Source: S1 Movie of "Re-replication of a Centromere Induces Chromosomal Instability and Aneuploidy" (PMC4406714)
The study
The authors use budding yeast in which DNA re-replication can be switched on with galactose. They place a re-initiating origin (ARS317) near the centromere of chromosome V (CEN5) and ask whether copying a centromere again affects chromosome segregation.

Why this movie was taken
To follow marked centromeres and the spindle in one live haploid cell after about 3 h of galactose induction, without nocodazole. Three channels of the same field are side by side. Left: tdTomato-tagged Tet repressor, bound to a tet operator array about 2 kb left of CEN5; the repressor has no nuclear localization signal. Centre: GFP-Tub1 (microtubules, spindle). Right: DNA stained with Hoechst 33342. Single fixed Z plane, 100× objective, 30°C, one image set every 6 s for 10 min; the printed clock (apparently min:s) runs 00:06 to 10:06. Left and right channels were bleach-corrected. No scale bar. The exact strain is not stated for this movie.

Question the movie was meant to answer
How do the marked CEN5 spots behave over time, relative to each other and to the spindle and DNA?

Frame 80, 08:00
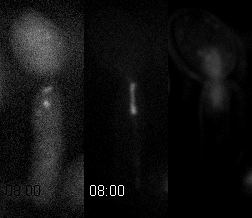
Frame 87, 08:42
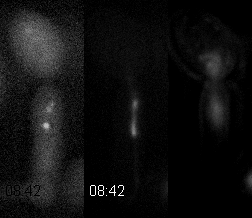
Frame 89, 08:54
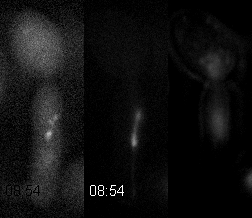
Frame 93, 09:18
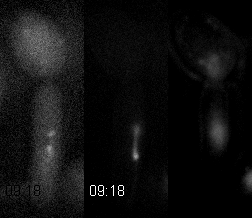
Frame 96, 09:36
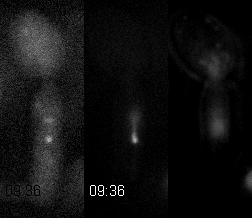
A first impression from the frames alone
Oval-side CEN5 signal splits across the spindle axis, turns toward the axis, then collapses into one focus. Seen: at about 08:00-08:18 the oval-side tet-repressor signal is a short oblique or transverse bar or pair, while the other CEN5 group is one compact bright focus. By 08:42-08:54 the pair lies more along the spindle, and by 09:18 it is a single compact focus. Established: tension from one microtubule should stretch a single pericentromere mainly along the spindle axis, so a sideways split at one pole is not the simplest form of that stretch. Inference: two CEN5 copies could be held by separate kinetochore microtubules from the same pole, or one copy could be detached and trailing, giving a 2:1 arrangement. The later merging means one decondensed array remains possible. The geometry of splitting, transverse or axial, may say more about copy number than the spot count does.

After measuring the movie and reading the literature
Paired centromere spots draw apart along the spindle
In one yeast cell with extra marked centromere spots, two spots near one spindle end begin almost side by side and over about 80 seconds become spaced further apart along the spindle, then can no longer be told apart about when that spindle end goes out of focus.

What cannot be tested comes first: there is one cell, no control movie, no Z stack and no kinetochore marker. The only other movie, S2, is the same data.

The paper asks what happens when a centromere is copied again within one cell cycle. The first reader saw the trailing CEN5 signal form a sideways bar, turn toward the spindle and collapse into one focus.

The bar is real. Two foci fit better than one in 14 of 15 frames from 78 to 92, and simulated single spots never passed as pairs. The lead spot in the same images is round, so motion or lens error is unlikely. The pair starts oblique, at 62-67 degrees to the spindle, and reaches 20-35 degrees.

The turn is better described as separation along the spindle. Axial spacing rises from 1.9 to as much as 8.0 pixels with no detected trend in sideways spacing. This holds for one event. Six frames of the earlier descent, 27-32, look similar, but that window was chosen afterwards and the full stretch 27-46 shows no significant trend.

Several tests went against a wider claim. In frames 1-8 the pair lies nearly along the spindle, with sideways spacing near zero, so spacing is not fixed. Axial spacing does not follow spindle length, speed or direction over 67 resolved frames, and in frames 27-32 it grows while the spindle shortens slightly. The cause of the separation is therefore unknown.

The collapse is doubtful. None of frames 93-101 passes the pair test, and from 94 the trailing spindle end is strongly blurred; by 95 its projection has shortened. Frame 93 is lost with no more blur than 92, so true merging or tilt remains possible there.

Two copies in one half-spindle is the likely reading. The paper calls this a three-spot cell, marks the foci in Fig 5C and draws the 2:1 attachment in Fig 6. Three-spot cells were 0 of 211 without ARS317 and 104 of 223 with it. Attachment of either trailing copy is untested, and one looped array or a detached copy is not excluded. The reader's rule that sideways splitting reports copy number is not established, because normal pericentric DNA also spreads radially. Two centromere dots at one pole that part at times were reported for syntelic sisters.

Verdict: a real but single example, already shown in the source figure; only the geometry is newly measured. Fast Z stacks with a kinetochore marker, with and without ARS317, would decide.

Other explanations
1. One copy detached and lagging: about 0.15. For: axial growth occurs during parts of two descents (78-92 and 27-32). Against: axial spacing has no relation to travel direction or speed over 67 frames; in 78-92 the farther focus keeps 4.7-8.6 px from the trailing spindle end, while in 27-32 it ends 0.4 px from it. Not excluded.
2. One decondensed or looped array read as two foci: about 0.2. For: pericentric DNA has radial sub-loops (PMC6947172), so a sideways split is not proof of copy number; the pair is unresolved in 34/101 frames. Against: 0/211 control cells with three spots.
3. Artefact: below 0.05. Lead focus round in the same frames (aspect 1.02-1.24); 0/40 false pairs. Red and green are taken in turn and red sits about 2-3 px to one side, so distances between red foci are safer than red-to-spindle distances.
4. Collapse only: tilt or defocus (about 0.7) against true merging (about 0.3). Failing frames have a broader trailing GFP end (median 2.55 against 2.23 px); frame 93 speaks for some real merging or tilt.

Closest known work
Nearest: PMC4406714 (source, opened): same cell, three spots and 2:1 model; left as new is only the measured geometry of the pair in one cell.
PMC3271067 (passages opened): two CEN4-GFP dots co-segregate with one pole and separate at some time points in cells overexpressing CIK1-CC. Same: transient split of two copies at one pole. Differs: ordinary sisters, spindle elongation, no angle in the passages read.
PMC6947172 (review, passages opened): ~250 nm centromere disc and radial sub-loops; makes sideways spread ordinary.
PMC4125069 (passages opened): pericentric stretch of normal sisters.
Ten searches used; the classic pericentromere-stretching papers were not returned, so absence is weak evidence.

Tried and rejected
Link of axial spacing to spindle length, speed or direction: rejected. Fixed sideways spacing across the movie: rejected by frames 1-8. 'Never turns in the earlier descent': also dropped, because frames 27-32 do show it although 27-46 as a whole does not. First spot finder cut some spindles short; 3-4-spot fits split the lead focus; in a check frames 72-77 were misassigned and the lead width hit its bound. A check returned nothing and was replaced by checks. Copy number from brightness dropped: single plane, bleach-corrected, changing focus.

